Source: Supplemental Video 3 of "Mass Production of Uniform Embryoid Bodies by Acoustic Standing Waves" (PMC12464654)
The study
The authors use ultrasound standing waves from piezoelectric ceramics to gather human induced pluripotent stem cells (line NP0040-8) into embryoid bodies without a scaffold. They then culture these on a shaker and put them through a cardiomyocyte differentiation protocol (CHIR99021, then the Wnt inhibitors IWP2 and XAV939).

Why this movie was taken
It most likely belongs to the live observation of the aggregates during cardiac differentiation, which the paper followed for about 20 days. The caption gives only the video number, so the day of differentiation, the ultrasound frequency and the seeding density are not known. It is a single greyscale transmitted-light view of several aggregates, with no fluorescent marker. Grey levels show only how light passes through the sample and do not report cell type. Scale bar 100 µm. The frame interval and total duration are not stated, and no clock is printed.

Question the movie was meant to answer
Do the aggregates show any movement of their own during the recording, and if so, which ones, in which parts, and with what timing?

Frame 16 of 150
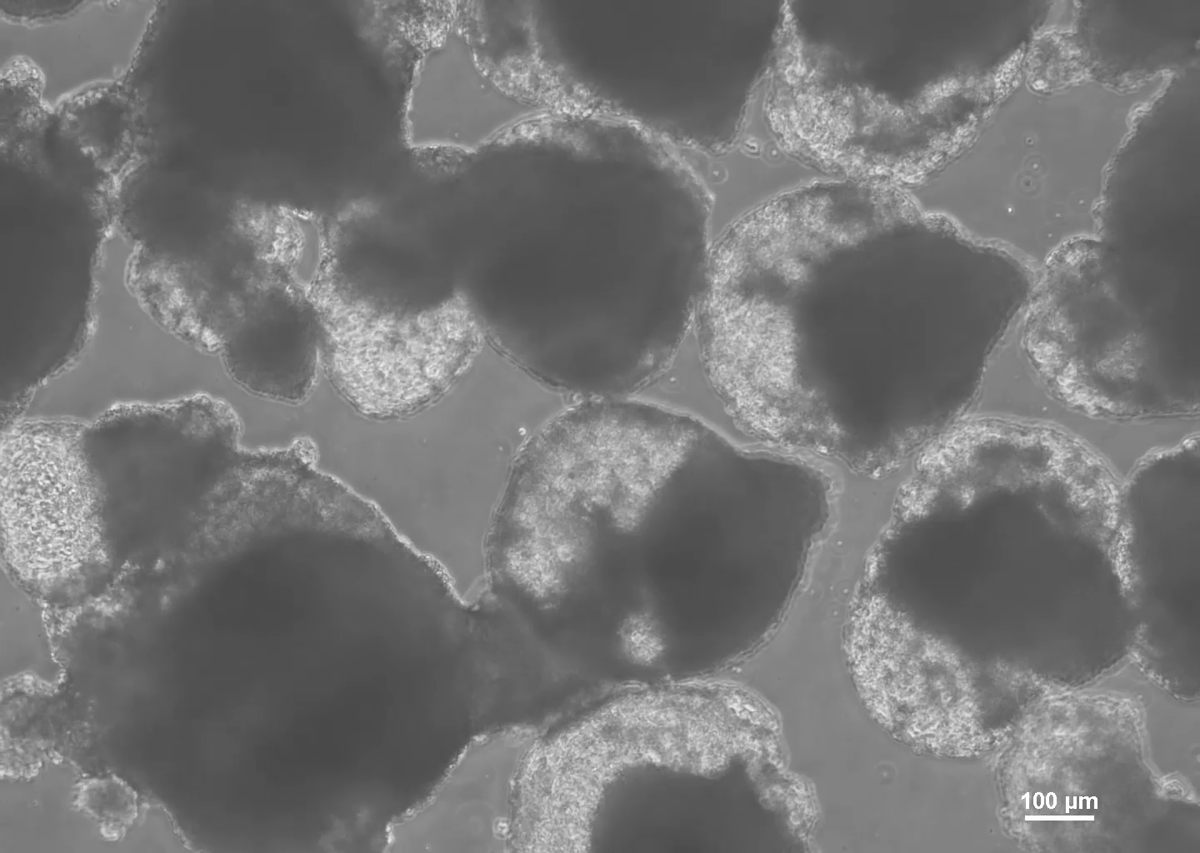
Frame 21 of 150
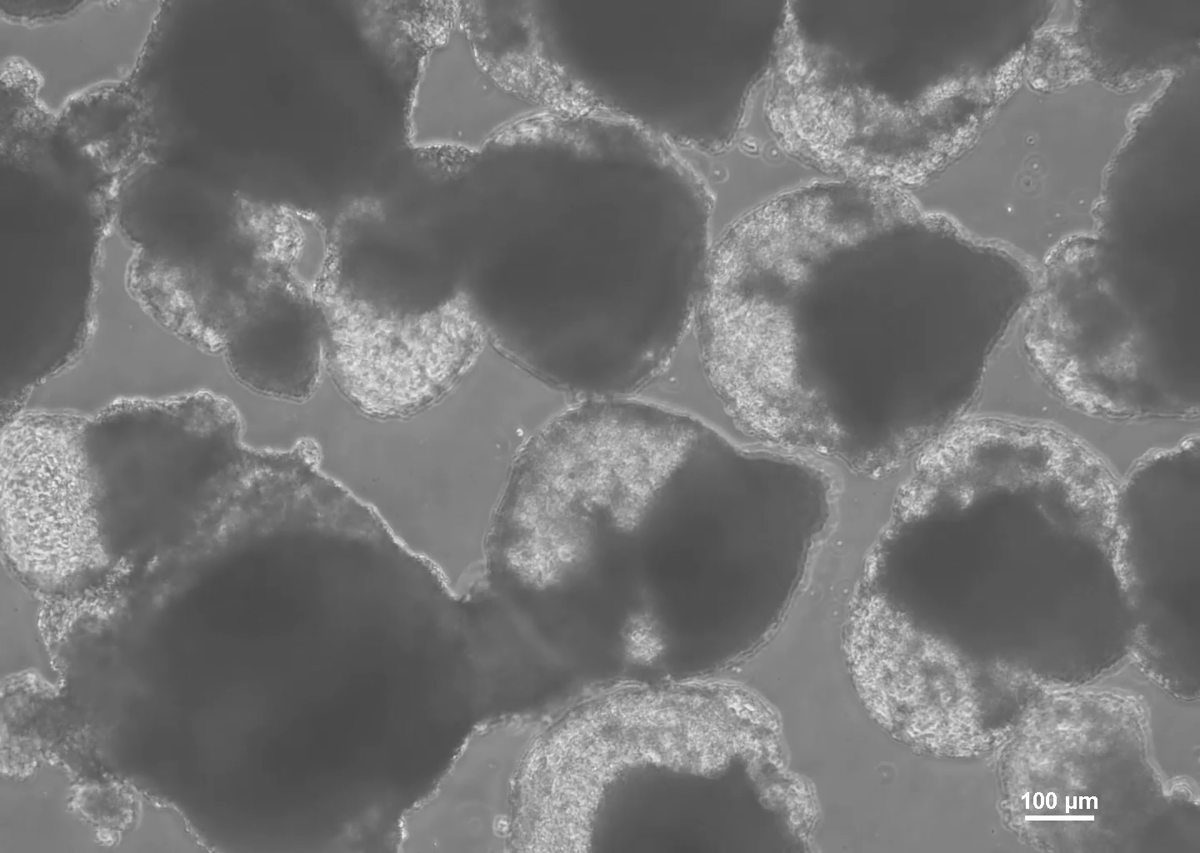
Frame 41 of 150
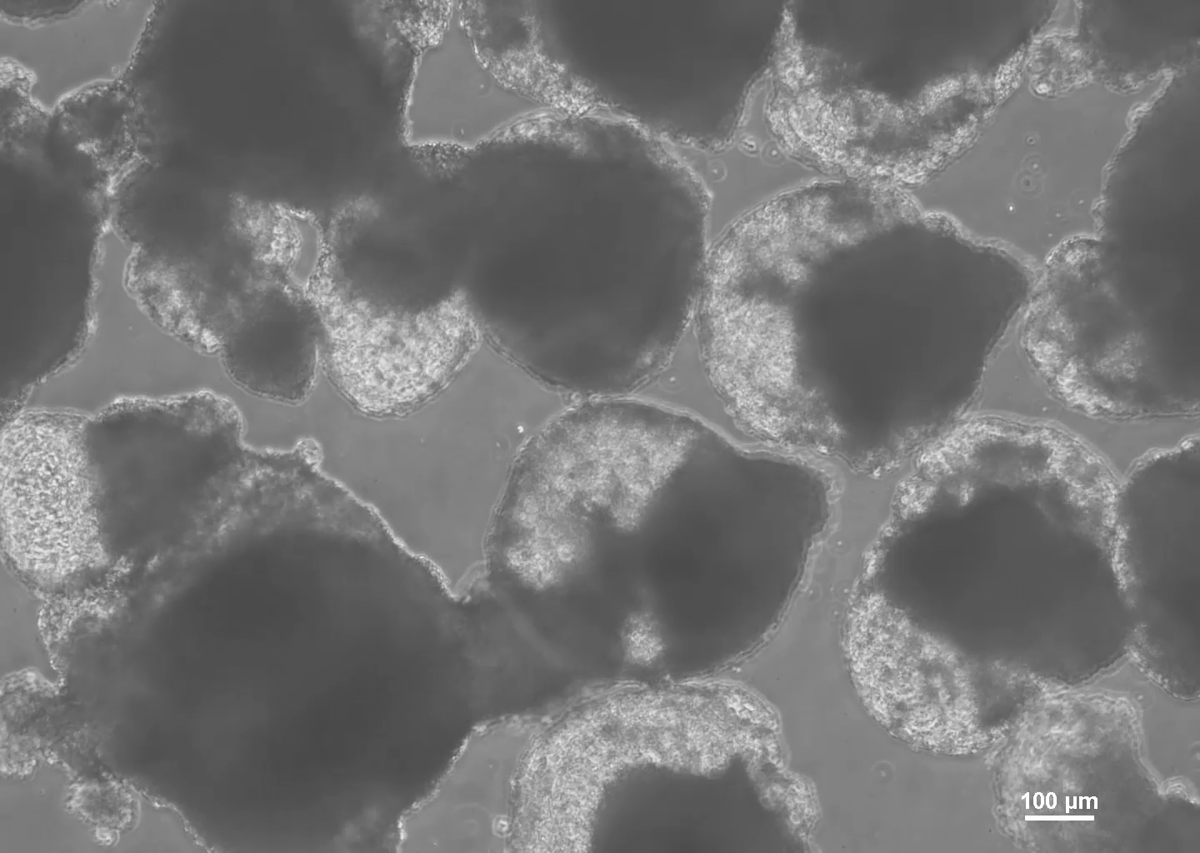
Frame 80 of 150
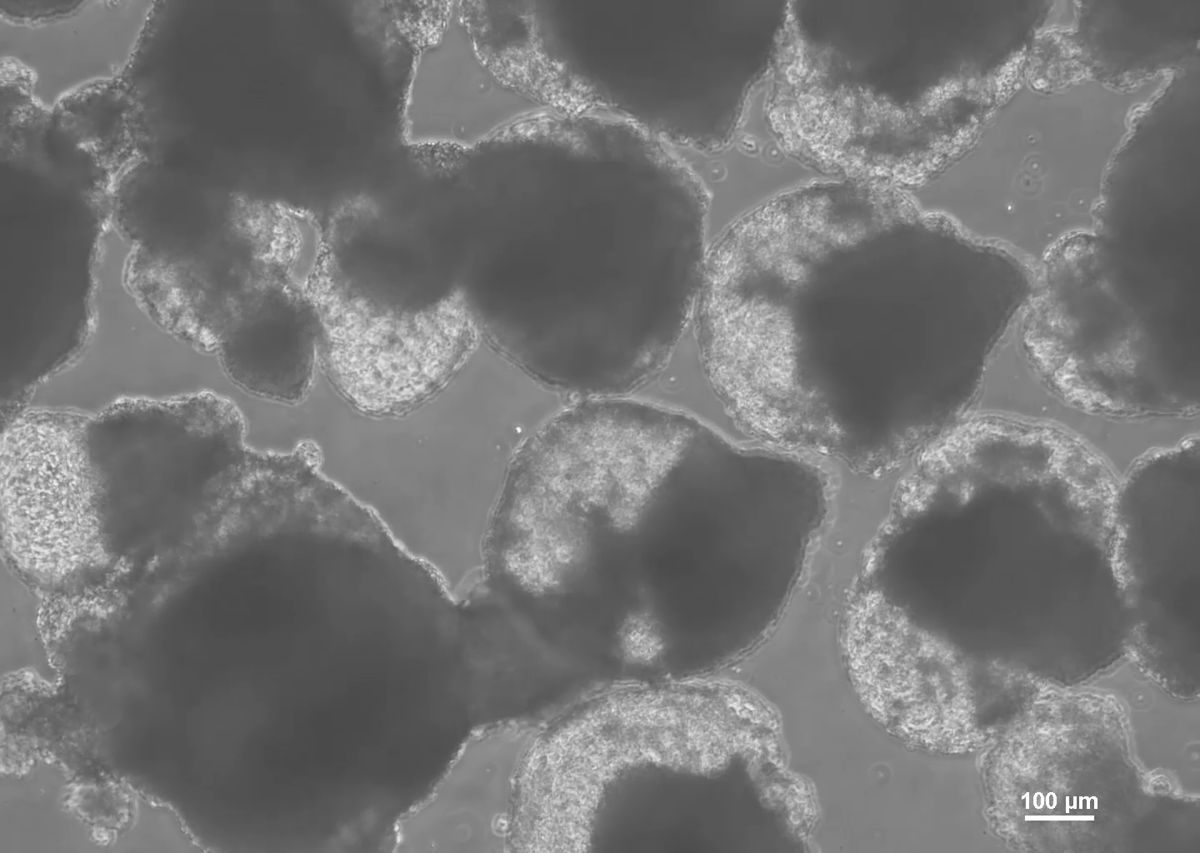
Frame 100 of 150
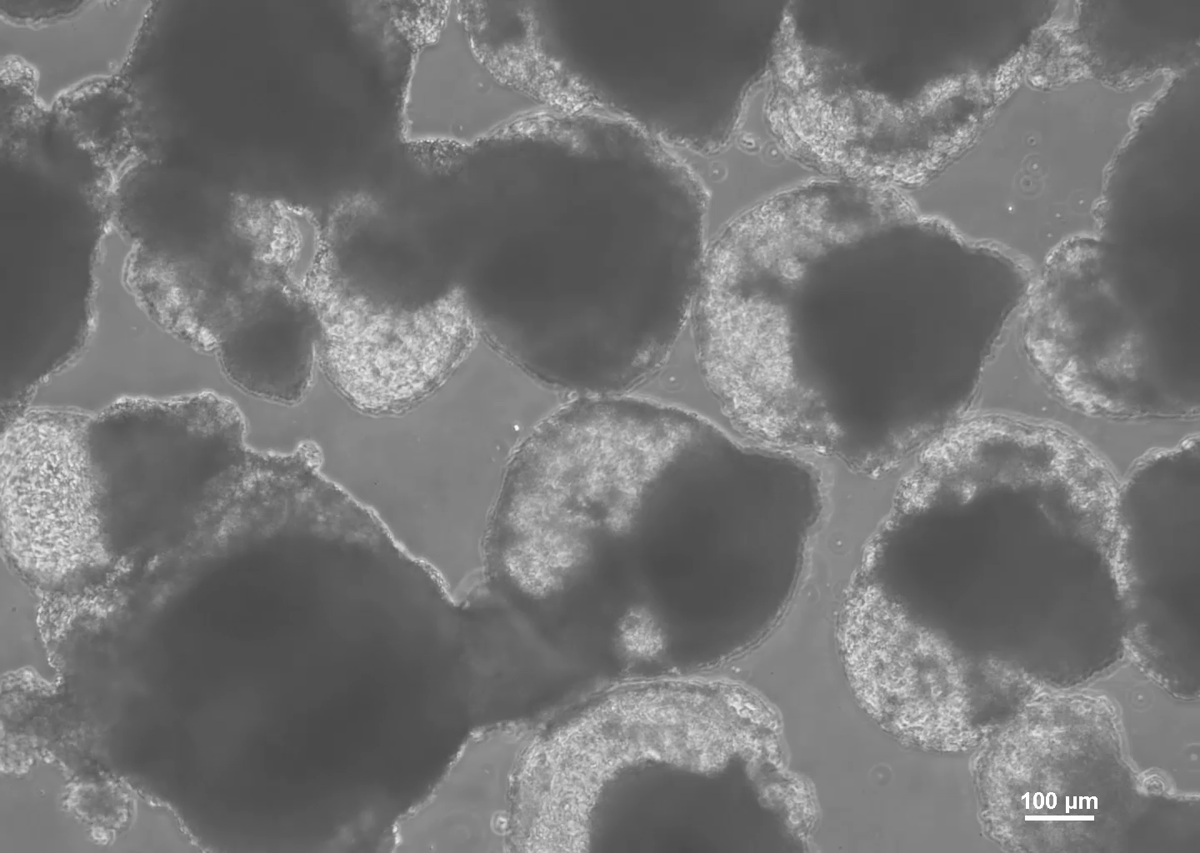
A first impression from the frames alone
Activation crosses the large mass very slowly relative to its beat period, whatever the frame rate. From the notes: flank leads notch by 3 frames in every 20-frame cycle, so the crossing takes about 15% of the beat period. By the scale bar the path is roughly half a millimetre. Established knowledge: well-coupled stem-cell-derived cardiac tissue usually conducts at centimetres per second or faster and would cross this distance in milliseconds to about ten milliseconds. For that to be 15% of a cycle, the whole beat would have to last well under a tenth of a second, which is implausible. The argument needs no clock. Inference: conduction is strongly slowed or follows a tortuous path through poorly coupled tissue, or the sequence includes mechanical delay or a relay between separate contractile islands.

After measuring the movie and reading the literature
Far side of one fused clump moves late
In one large fused clump of lab-grown heart tissue, the far side starts to move about a seventh of a beat after the side that moves first, in seven of seven beats; whether this is a slow electrical signal, a hold-up where pieces join, or a mechanical tug was not tested.

No electrical, calcium, pacing or staining data exist for this mass, so what delays it cannot be decided from the movie. What can be seen is this: in one fused mass, in seven of seven beats, the south-west rim starts to move 2.7-3.2 frames before the notch, in a 20-frame period. The left-edge protrusion leads slightly more (3.2 frames over about 640 µm); the inner ragged flank, about 540 µm away, leads by only 1.85 frames. The first reader's three frames and 15% therefore hold for the outer flank, not the inner one.

The result depends on using onset. By peak speed the flank comes after the notch, because it moves twice in each beat, and at a higher threshold part of the inner flank also becomes late. Simple artefacts are unlikely: neighbours in the same frames have other periods, and the only duplicated frame is outside the window.

Videos 1 and 2 gave no clear repeat. Six of seven aggregates spread 3-8% of their period, against 17% here; the seventh was irregular. In frames the contrast is smaller: two Video 1 aggregates spread 2.3-2.5 frames against 3.5, and all compared areas were smaller. The comparison suggests the mass is unusual but is not a matched control.

The interpretation is partly supported. Conduction typical of hiPSC or hESC monolayers (35 mm/s at day 18) would indeed cross too fast for any ordinary beat. Embryonic-type conduction of 0.5-1.3 cm/s is not excluded. Most of the delay lies close to the protrusion, which is the mouth of a lobe leaving the field; a point 287 µm away is as late as the notch at 638 µm, and membrane beside the notch is stretched before it shortens. These favour a relay with hold-ups at junctions (about 45%). Against it, onset is graded along both rims, and the late point and the notch could partly be moved passively. A mechanical sequence (about 28%) is a serious rival, since contraction order need not follow excitation order in hiPSC-CM sheets; continuous slow conduction has about 20%.

The paper reports regular beating but, in what I read, no timing within aggregates. Fused cardiac spheroids with a fibroblast-imposed step delay are the nearest known case. This is one uncontrolled, motion-only example. Calcium or voltage imaging with the off-field lobe in view, then cut away, would decide it.

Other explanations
(1) Mechanical sequence, about 28%: the off-field neighbour tugs the flank before the mass fires, or excitation is near-simultaneous and contraction delays or load differ. For: in hiPSC-CM sheets contraction began at several sites regardless of excitation order, and the centre may be passively stretched; here the flank's largest movement comes late, at 18.5. Against: fixed lead of 2.7-3.2 frames in 7 of 7 cycles; smaller spreads in three Video 2 aggregates (0.5-1.1 frames, unmatched in area). (2) Continuous slow, embryonic-type conduction, about 20%. For: graded onset along both rims; embryonic chick outflow tract 0.5-1.3 cm/s, early ventricle 0.9 cm/s; by arithmetic 0.5 cm/s over 540 µm takes 108 ms, 15% of a 0.72 s beat. Against: onset not ordered by straight-line distance at the one late point tested. (3) Tortuous or out-of-plane path, about 6%: untestable in one projection. (4) Acquisition artefact, about 1%: changed playback speed leaves the fraction of the period unchanged; no duplicates in the window; other periods coexist.

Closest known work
Nearest: PMC5929561 (opened), directed fusion of cardiac spheroids. Same: scaffold-free fused aggregates with localised step delay, 102±27 ms across a fibroblast spheroid against 5.9±1.4 ms across a myocyte spheroid. Differs: voltage mapping of deliberately assembled chains; here one mass, human iPSC tissue, motion only, cause unseen. What is left as new: one uncontrolled example of ordered movement in a mass that was not deliberately assembled. PMC7511828 (opened): field potential plus motion in hiPSC-CM sheets; contraction order need not match excitation; 0.19-0.23 m/s when paced. PMC5339708 (opened): hESC-CM monolayers 35 mm/s at day 18, 120 mm/s at day 28. PMC5715694 (opened): embryonic chick 0.5-1.3 cm/s. PMC7031392 (abstract only): circulating waves in hiPSC-CM rings.

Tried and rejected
Divergence maps to locate active shortening: too noisy in the opaque interior. Wave-speed fit: interior onsets have SD 1-3 frames. Step versus ramp: undecided; rim lines are graded, flow is blurred and sampling is one frame. Peak speed as a timing mark: gives the flank after the notch because the flank moves twice per beat. Sub-frame timing: period locked at 20 frames. Absolute speed: no frame rate found, none claimed. V1 left as a repeat: irregular intervals 25, 29, 35 and scattered map. Whole-frame differences as beat timing: mixed by neighbours.

